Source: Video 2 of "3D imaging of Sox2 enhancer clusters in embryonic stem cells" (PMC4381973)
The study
The authors image single molecules of the transcription factor Sox2 in living mouse D3 embryonic stem cells, to map in 3D where it stays bound in the nucleus and to study how it searches for its DNA targets.

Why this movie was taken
It is example raw data for the 3D mapping. Cells stably express HaloTag-Sox2; a very low dose of the membrane-permeable dye JF549-HaloTag ligand diffuses in gradually, so that only a few Sox2 molecules are labelled at a time. Bright spots on black are JF549 signal; there is one channel and one panel. A lattice light sheet is stepped through the whole nucleus in 300 nm z steps, described as 50 ms per image and one volume every 3 s, repeated about 500 times. No treatment is mentioned. No clock, scale bar or label is visible in the frames supplied. It is not stated whether successive movie frames are z planes, time points or both, nor the playback speed.

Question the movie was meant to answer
Can individual labelled Sox2 molecules be detected through the depth of a living cell, and where do they appear?

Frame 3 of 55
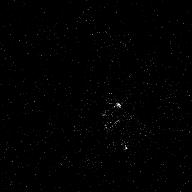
Sox2 is a transcription factor that helps keep mouse embryonic stem cells pluripotent. From other work, its HMG domain inserts into the DNA minor groove and bends the helix, often beside Oct4 at enhancers. To find such sites, a Sox2 molecule alternates diffusion through the nucleoplasm with brief nonspecific contacts, and stays about 10 s when it binds a specific target (PMC6375704). Here each Sox2 carries a HaloTag, which bonds covalently to JF549 ligand entering the cell. Because the dye is scarce, nearly all Sox2 stays dark, and the few labelled molecules sample the whole population. During a 50 ms exposure a freely diffusing molecule should smear into background, whereas a chromatin-bound one should hold still and form a compact spot. The experiment uses this contrast to map stable binding in 3D.

At this moment very few labelled Sox2 molecules are detectable. One compact spot has just appeared where almost nothing was seen a frame earlier; a weaker spot, well apart from it, was the only clear one in that earlier frame and is still in place. Both are probably Sox2 held on chromatin, though two frames cannot show how long either stays or exclude several molecules close together. The nuclear boundary is not visible, and the grainy texture elsewhere, mostly noise and compression, should not be counted as Sox2.

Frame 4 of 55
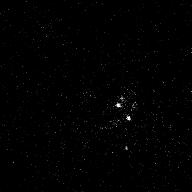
At least two Sox2 molecules are probably held on chromatin here: the bright spot brightens further in place, and the weaker one keeps the same place at about the same strength for a third frame. Freely diffusing Sox2 would be unlikely to give compact spots at the same positions repeatedly.

A second strong spot has appeared close to the bright one, with a fainter candidate beside it. If this frame is the next z plane, 300 nm away, the new spot is probably a Sox2 molecule already bound at that depth, and the persisting spots are molecules whose blur spans several planes. If it is instead a later time point, a molecule may have just bound there, or its dye may have turned on. The first reading seems likelier, since 55 frames is close to the roughly 60 exposures of 50 ms that fit in one 3 s volume. The persistence therefore cannot yet be read as a residence time.

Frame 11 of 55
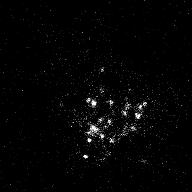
Many more bound Sox2 molecules are now detectable, about fifteen compact spots against three before, and they occupy a much wider patch. This probably reflects the light sheet entering the body of the nucleus rather than a burst of binding. If each frame is one 300 nm step, seven steps go about 2 µm deeper, and a rounded nucleus would widen in cross-section just like this. Gradual dye entry could add spots, but would not readily explain an expanding footprint.

Several spots last two or three frames and then fade, as expected when a held molecule's blur spans adjacent planes, so the depth reading gains support. The labelled Sox2 is uneven: spots first lined the margins of a dimmer interior, which later planes partly filled. That gap could be chromatin-poor space, perhaps a nucleolus, or just chance with so few labelled molecules. The largest patches probably contain several unresolved molecules, and one plane cannot establish true clustering.

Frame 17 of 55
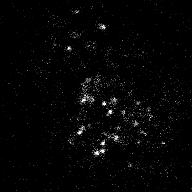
The labelled Sox2 molecules stay numerous across the main nucleus, roughly a dozen or more compact spots per frame. The count has levelled off, as expected if the light sheet is now passing through the nuclear body. Most of the earlier spots have been replaced within two or three frames, as chromatin-held molecules passing through focus would be, so the turnover need not mean unbinding. A central site is the exception: it stays occupied in place for about six frames, broadening once on the way. If each frame is a 300 nm step, it spans about 1.5 µm, so it probably holds two or more bound molecules stacked in depth rather than one.

Sox2 has also been appearing well beyond this patch, at first as single isolated spots. Now two faint hazes, across a dimmer band, sharpen into compact spots within one frame. They probably lie in a neighbouring nucleus, since these cells grow in tight colonies, though a lobe of the same nucleus is possible. Haze around the main spots may mix out-of-focus bound molecules with diffusing Sox2. The dim interior gaps shift between frames, which weakens the nucleolus suggestion and favours sparse labelling.

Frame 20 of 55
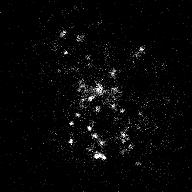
Sox2 is still held at many sites through the nuclear body, and its molecules appear and fade as they would if the light sheet were moving past them. Two neighbouring spots near the nuclear margin stay in place; by now one has faded and the other remains. Several molecules on that side first appear in the preceding frame and are still nearly in place now. A brighter patch at the opposite end of the nucleus lasts all four frames and changes shape. If each frame is a 300 nm step, it spans about 0.9 µm, so it is probably several bound molecules at different depths rather than one.

A dim interior, ringed by spots, recurs in roughly the same place over the last three frames. This partly revives the nucleolus suggestion the last note played down, though sparse labelling could still leave such a gap. Beside it, a broad haze has brightened, perhaps from out-of-focus bound molecules, diffusing Sox2, or both.

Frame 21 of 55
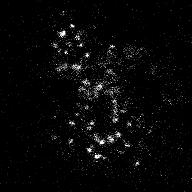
Labelled Sox2 molecules now outline the dim interior more completely: new compact spots line one flank and its lower edge, alongside several still held from the last frame. The gap stays nearly empty while its surroundings fill, which strengthens the nucleolus reading, since nucleoli hold little of the DNA that Sox2 binds and exclude tagged Sox2 in other ES cells (PMC7089971). A dense heterochromatin focus is a weaker alternative, because bright Sox2 foci in those cells overlap condensed chromatin. With so few labelled molecules the ring is not proof of Sox2 gathering at a nucleolar surface.

Sox2 spots beyond the opposite side of the hazy region have roughly doubled, to about ten, with two of the earlier ones still in place. So many appearing together suggests the light sheet has reached deeper into a neighbouring nucleus, or a lobe of this one, rather than independent binding events coinciding. The elongated bright patch near the nuclear margin has lost most of one end while the other persists, supporting several molecules there.

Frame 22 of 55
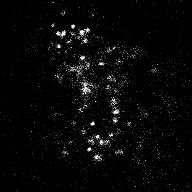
Sox2 molecules on the far side and lower edge of the dim interior mostly stay put, as expected for chromatin-held protein whose blur spans two planes: two on the flank and several along the lower edge reappear almost in place, some sharper. Others along that edge fade or are replaced. Toward the hazy region, however, the bright spot and haze that capped the gap have disappeared, so the interior now opens that way. A nucleolus could change outline like this between planes, but one lost molecule could also open the gap, so the ring is weaker evidence than the last note suggested.

In the probable neighbouring nucleus, one bright patch now resolves into two adjacent spots, consistent with at least two bound molecules. Several further compact spots sharpen or appear nearby while others fade, as depth sectioning would produce. Between the two groups, haze has condensed into a broad patch, perhaps bound molecules nearing focus mixed with diffusing Sox2.

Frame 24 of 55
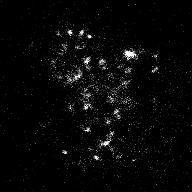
Labelled Sox2 is still held at many sites, and one concentration stands out: at the nuclear margin, beside the probable neighbouring nucleus, a faint haze gathers into a patch and then becomes the strongest signal in view. It is larger and brighter than the single spots, so several bound molecules are probably coming into focus together, although a dye aggregate is possible.

The broad patch between the two groups sharpens to a compact core and then largely fades, supporting the earlier idea of bound molecules nearing focus. A nearby spot does the reverse, broadening from a sharp point. These opposite sequences fit light-sheet stepping better than synchronized binding and release. A flank molecule, one at the lower edge and one in the neighbouring nucleus hold position throughout.

The dim interior is less clearly outlined now that signal has moved closer on both sides. A nucleolus tapering with depth could explain this, but so could chance labelling.

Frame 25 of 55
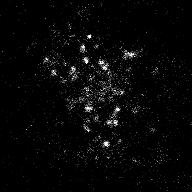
Labelled Sox2 molecules remain held at many chromatin sites, with sharp turnover at some and stability at others. The strong concentration at the nuclear margin stays in place but loses much of its brightness, leaving an uneven, elongated remnant. That suits several bound molecules leaving focus, though unbinding, bleaching or a defocusing dye aggregate would look similar.

In the probable neighbouring nucleus, one compact molecule holds position while three spots beside it fade to faint traces or disappear, and another sharpens from a weak haze nearby. Closer to the centre, a faint companion brightens into a distinct spot next to a persistent one, probably two molecules at slightly different depths.

Haze spreads more continuously between the two groups, perhaps defocused bound Sox2 mixed with diffusing molecules. This makes a single lobed nucleus harder to dismiss. A pair of spots now borders the narrowed dim interior, so the nucleolus reading remains tentative.

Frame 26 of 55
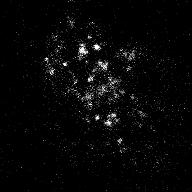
Several Sox2 molecules come into focus at sites where they were already faintly visible, the best sign yet of chromatin-held protein passing through the light sheet. Five weak traces, three in or beside the probable neighbouring nucleus and two around the dim interior, sharpen or brighten almost in place. Fresh binding would not usually be preceded by a trace at the same site, though flicker could mimic one or two.

Losses are more ambiguous. A strong spot in the neighbouring nucleus and another at the lower edge of the dim interior nearly vanish in one frame, without a clear broad phase, so unbinding, bleaching or blinking is as plausible as defocus. The marginal concentration instead spreads into haze, extending its earlier fading and fitting molecules leaving focus.

With that lower-edge molecule and a nearby flank one gone, the dim interior has lost much of its outline, so the nucleolus reading weakens further. Haze still bridges the two groups, leaving one lobed nucleus possible.

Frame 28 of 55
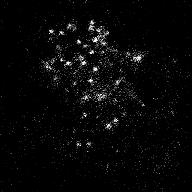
Labelled Sox2 is now held at many separate sites in the more crowded group, where larger patches give way to compact spots. One broad, bright patch shrinks to a small spot and then disappears, while its strong neighbour dims before vanishing; molecules leaving focus would fade in steps like this, though unbinding or bleaching is possible. Nearby, a weak trace broadens and then sharpens, and another molecule holds position throughout, as expected for chromatin-held Sox2. Several molecules also appear along the outer edge of this group, probably because the light sheet has reached a different part of the nucleus.

The sparser group, where the light sheet entered first, has lost about half its signal since its widest planes, so the sheet is probably leaving that nucleus. Bound molecules there briefly form an arc around a dark gap inside the position of the earlier dim interior, but smaller; one frame later only two clear spots of the arc remain. A tapering nucleolus would keep its place and shrink in this way, though so few molecules cannot establish it. The marginal haze regathers into a strong patch slightly farther out, so my earlier reading of molecules simply leaving focus was incomplete: others probably lie deeper.

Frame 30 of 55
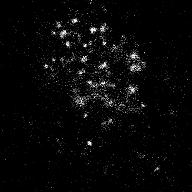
Labelled Sox2 stays bound at scattered sites while the plane through the nucleus probably shifts. Three molecules, two in the sparser group and one at the side of the haze, hold almost the same position for three frames. One sparse-group molecule sharpens from a faint trace while its partner disappears, so neighbours need not share a fate. In the crowded group, one molecule fades and returns nearly in place, which suits blinking or a different molecule close by better than smooth defocus.

At the margin, the concentration holds, and a second broad patch appears beside it in one frame. A third, farther along, brightens from weak haze, as molecules coming into focus would. All are broad enough to hold several molecules, though defocus could enlarge one.

The haze now ends in an arched edge facing the sparser group, with a darker strip beyond, from the middle frame onward. This may be a nuclear boundary, making one lobed nucleus less likely, but no membrane marker confirms it.

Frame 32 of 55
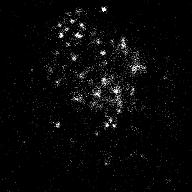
Labelled Sox2 stays chromatin-bound at many sites, with opposite focus sequences running side by side. At the outer edge of the crowded group, one molecule grows from a faint trace into the brightest compact spot in view over three frames; another, deeper in that group, brightens in place and broadens, perhaps as a second joins it. Meanwhile, two broad neighbours weaken stepwise and vanish. Such mixed gains and losses still fit the light sheet stepping past bound molecules, though some losses could be bleaching or unbinding.

In the sparser group, an elongated signal becomes three close spots, probably separate molecules at different depths, while an isolated spot dims and disappears. At the margin, only one of the three patches remains strong.

The haze loses its arch and gathers around several bright cores, probably bound molecules nearing focus amid defocused or diffusing Sox2. One streak now reaches toward the three spots, so the proposed nuclear boundary looks less secure than I suggested.

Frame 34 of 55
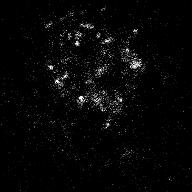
Bound Sox2 is now being lost from both groups. The sparser group drops to one clear molecule: its isolated spot disappears first, and the close trio collapses to an elongated signal, then a small spot, completing a loss that began several frames ago. The body of the crowded group also thins, from about twenty clear spots to about twelve, while the haze and margin stay populated. The light sheet is probably all but out of the first-entered nucleus or lobe and crossing a sparser stretch of the second, although bleaching or unbinding could contribute.

Along the outer flank of the crowded group, one molecule sharpens from a faint trace while another holds position, as chromatin-bound Sox2 would. At the haze edge, a weak patch brightens abruptly and then shrinks to a compact core, probably several molecules crossing focus.

Several bright cores within the haze vanish together, leaving a dark gap between it and the margin, where the concentration persists and tightens. The gap could be nucleolar, but two frames of sparse labelling cannot establish that.

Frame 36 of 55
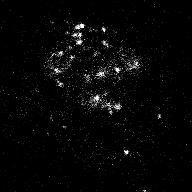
Sox2 stays bound across the crowded group, where several hazy or faint signals resolve into compact spots, as when held molecules come into focus. Near its outer edge, one molecule holds position while a broad neighbour sharpens and then splits in two; an elongated signal beyond also becomes two bright spots. The lower haze condenses around a core, while the spot beside it fades stepwise. Conversely, the marginal concentration stays tight for one frame and then loosens and dims, probably leaving focus.

The sparser region is nearly empty, with only about a quarter of the signal it had at its widest planes, but it is not yet blank. Its remaining spot vanishes, while elsewhere in it a faint haze sharpens over two frames into a bright compact molecule, and a second, farther out, brightens from a trace. These are probably the last bound molecules near the end of that nucleus.

The dark gap persists but changes outline, with an abrupt new spot on its upper border, so a nucleolus remains possible. On the outer flank, Sox2 signal now forms a small ring, which could be a chromatin feature, chance spacing or defocus.

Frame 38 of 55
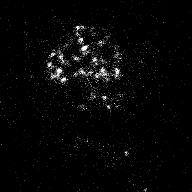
Chromatin-bound Sox2 is now concentrated in a more compact, crowded group, while signal around it thins. The diffuse patch on the side opposite the outer flank spreads, weakens and vanishes over two frames. Below the dark gap, the broad haze breaks up, leaving two small compact spots. The light sheet is probably approaching the tapering end of this nucleus or lobe, although bleaching or unbinding could remove some signal.

Inside the group, one molecule appears weakly, then becomes the brightest spot in view. A central trace sharpens and stays nearly in place, as a bound molecule coming into focus would. In the sparser region, one molecule holds position for three frames and dims only in the last, while another disappears at once.

The small flank ring breaks into an arc, then separate spots around a dim centre. It probably consists of several bound molecules, but chance spacing remains possible.

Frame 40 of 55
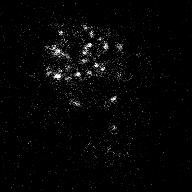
Sox2 molecules in the crowded group mostly resolve in place, as chromatin-held protein would while the light sheet moves past. The brightest molecule broadens, then gives way to two adjacent spots, so it probably included at least two bound molecules at slightly different depths. Along the group's inner edge, facing the dark gap, broad signals sharpen into a row of compact spots, several holding position from one frame to the next. A patch at one end of that row instead fades stepwise to haze.

The group is not narrowing: new molecules sharpen near its rim and its width is about the same. That weakens my suggestion that this nucleus or lobe was tapering. Below the gap, two compact spots give way to haze, which then condenses into one bright molecule.

The sparser group loses its clear molecule in one frame; another appears elsewhere without a trace. Bleaching, unbinding or fresh binding fits these abrupt changes as well as depth does. On the outer flank, the ring's remnants are no longer recognisable, so chance spacing looks likelier.

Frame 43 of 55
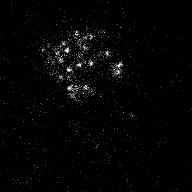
Sox2 remains chromatin-bound across the crowded group, but labelled molecules are thinning beyond it, so the light sheet has probably almost cleared the other nucleus or lobe, the one it entered first. That region loses its molecule at once, and one replacement farther out sharpens from a trace and then dims, although bleaching could contribute.

Within the crowded group, a central molecule sharpens from haze, holds position and broadens as a neighbour joins it. A rim molecule stays nearly in place for three frames while fading last, as bound protein leaving focus would. Opposite the outer flank, haze condenses and resolves into two bright spots, probably several molecules entering focus.

At the group's lower edge, a faint trace brightens into an elongated patch, then spreads sideways around two cores. The two signals previously below the dark gap disappear. The gap is now partly filled, so a single fixed nucleolus looks less likely, though a tapering one remains possible.

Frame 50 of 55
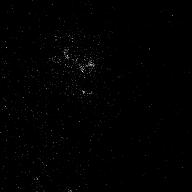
The light sheet is probably passing out through the far end of the second, more crowded nucleus or lobe; the one it entered first is already behind it. Chromatin-bound Sox2 falls from about fifteen clear spots to a few faint ones, while the occupied area contracts and its haze dims. Mass unbinding would be expected to leave more diffusing Sox2 behind. If these are successive 50 ms exposures, the loss takes about 0.35 s, far shorter than the roughly 10 s known for specifically bound Sox2 (PMC6375704). Bleaching could add to the loss, but would not readily explain the shrinking outline.

Individual molecules fit this reading. Near the rim, one rises from a trace to the brightest spot, then dims and disappears over the next two frames, like a held molecule crossing focus. On the outer flank, a row of bright cores reduces stepwise to a faint arc, while two inner spots persist nearly in place as they blur. The tapering I suggested earlier is now convincing. The sparser region shows no clear bound molecule.

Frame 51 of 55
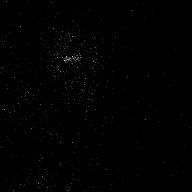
Sox2 molecules continue to leave detection as the light sheet probably nears the nuclear cap. The two inner bound molecules that were already blurring are no longer distinct, completing their loss of focus, while the small spot below them vanishes at once and could equally have bleached or unbound.

One broad, elongated signal now dominates, beginning beside the upper spot of the last frame and extending into an area that held only weak traces. It probably combines the blur of two or more bound molecules at slightly different depths; one molecule moving during the exposure could also stretch its image, and a single frame cannot separate these.

A faint haze lingers around it. Defocused bound Sox2 and diffusing Sox2 would both look like this, so some unbinding cannot be excluded, although the contracting footprint still favours depth.

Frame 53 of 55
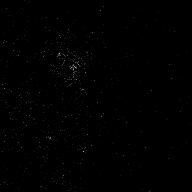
The last prominent Sox2 signal is losing focus, and no clear compact bound molecule remains, so the light sheet has probably all but cleared the nuclear cap. The elongated signal gives way within one frame to a rounded haze with a faint core slightly below it. That haze then dims and contracts, leaving two weak concentrations. Neither lines up well with the earlier core, so they cannot be followed as one molecule, and at this brightness they are close to noise.

Two or more chromatin-held molecules blurring at different depths would fade in this way. Their successive positions could also reflect one molecule diffusing, and bleaching may contribute. The remaining haze is probably defocused bound Sox2 with some freely diffusing protein. Its shrinking outline favours a depth limit, since unbinding alone should release Sox2 into the nucleoplasm without narrowing the nucleus. The sparse grain around it is not evidence of Sox2 elsewhere.

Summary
Sox2 searches the ES cell nucleus by alternating diffusion with brief DNA contacts and, from other work, stays about 10 s at specific targets (PMC6375704). Sparse JF549 labelling leaves most Sox2 dark, so compact spots probably report molecules held on chromatin.

The movie is very probably one passage of the light sheet through depth, about 2.7 s and 16 µm if each frame is a 50 ms, 300 nm step. Spots keep their place for two or three frames and then lose it, far sooner than 10 s. In the paper's companion stack with 200 nm steps they last more frames but a similar depth. The illuminated field also slides steadily sideways in both, as in a stepped scan.

A few molecules were detectable at frames 3–4, and about fifteen by frame 11. A second group was visible by frame 17, grew by frame 21 and soon outnumbered the first. The first-entered group thinned from about frame 22, had lost about half its signal by frame 28, and showed only isolated spots from frame 34 and none that was clear by frame 43. The second group shrank steadily from about frame 39, leaving haze at frame 53.

I called the second group the neighbour, and later "crowded". Two nuclei at staggered heights fit best, as in the companion stack, where a chromatin marker shows packed nuclei entering and leaving at different depths. One lobed nucleus remains possible.

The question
The movie answers it partly. Spots compatible with individual labelled Sox2 molecules are detectable at most depths: frames 11, 21, 28 and 38 show many separate compact spots, while frames 3 and 53 are sparse, probably near the nuclear limits. About 40% of spots reappear in place in the next frame, against about 5% expected by chance, which supports chromatin-held molecules crossing focus. They appear scattered through the nuclear area, unevenly and with gaps.

Single-molecule identity is not proven, since that needs one-step bleaching or calibrated brightness, and larger patches or sites occupied for six or more frames probably hold several molecules. Without a nuclear marker their position relative to the boundary is inferred, and one pass cannot measure residence times.

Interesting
First, a dim interior in the first group stays in one place from about frame 18 to 24 and seems to shrink into an arc at frame 27; another gap crosses the second group at frames 34–40. Either could be a nucleolus: in another ES cell from the same study with dense Sox2 labelling, a nucleolus-like hole keeps only about 40% of the nuclear Sox2 signal, and tagged Sox2 is excluded from nucleoli elsewhere (PMC7089971). Gaps this large are uncommon if the spots are scattered at random, but the first is borderline and both were picked out by eye, so confidence is low to moderate. Pooling positions over all volumes, alongside a fibrillarin marker and a DNA stain, would test it.

Second, broad bright patches recur at the nuclear margin (frames 24–36), and some signals split into adjacent spots (frames 36 and 40). Several Sox2 molecules may bind close together, perhaps at neighbouring enhancers. I am moderately sure of multiple molecules, but not of true clustering. Comparing pooled positions with random placement and a DNA-binding mutant, and excluding dye aggregates, would test it.

Third, the two groups hold similar densities of bound Sox2. Each shows about four spots per equal area, and similar mean brightness, when it is the main one in view (frames 10–15 and 37–44). The contrast between crowded and sparse from frame 28 is therefore probably a matter of depth, not of cells differing in Sox2 or dye uptake. Confidence is moderate. A nuclear-envelope marker and saturating HaloTag labelling afterward would test it.

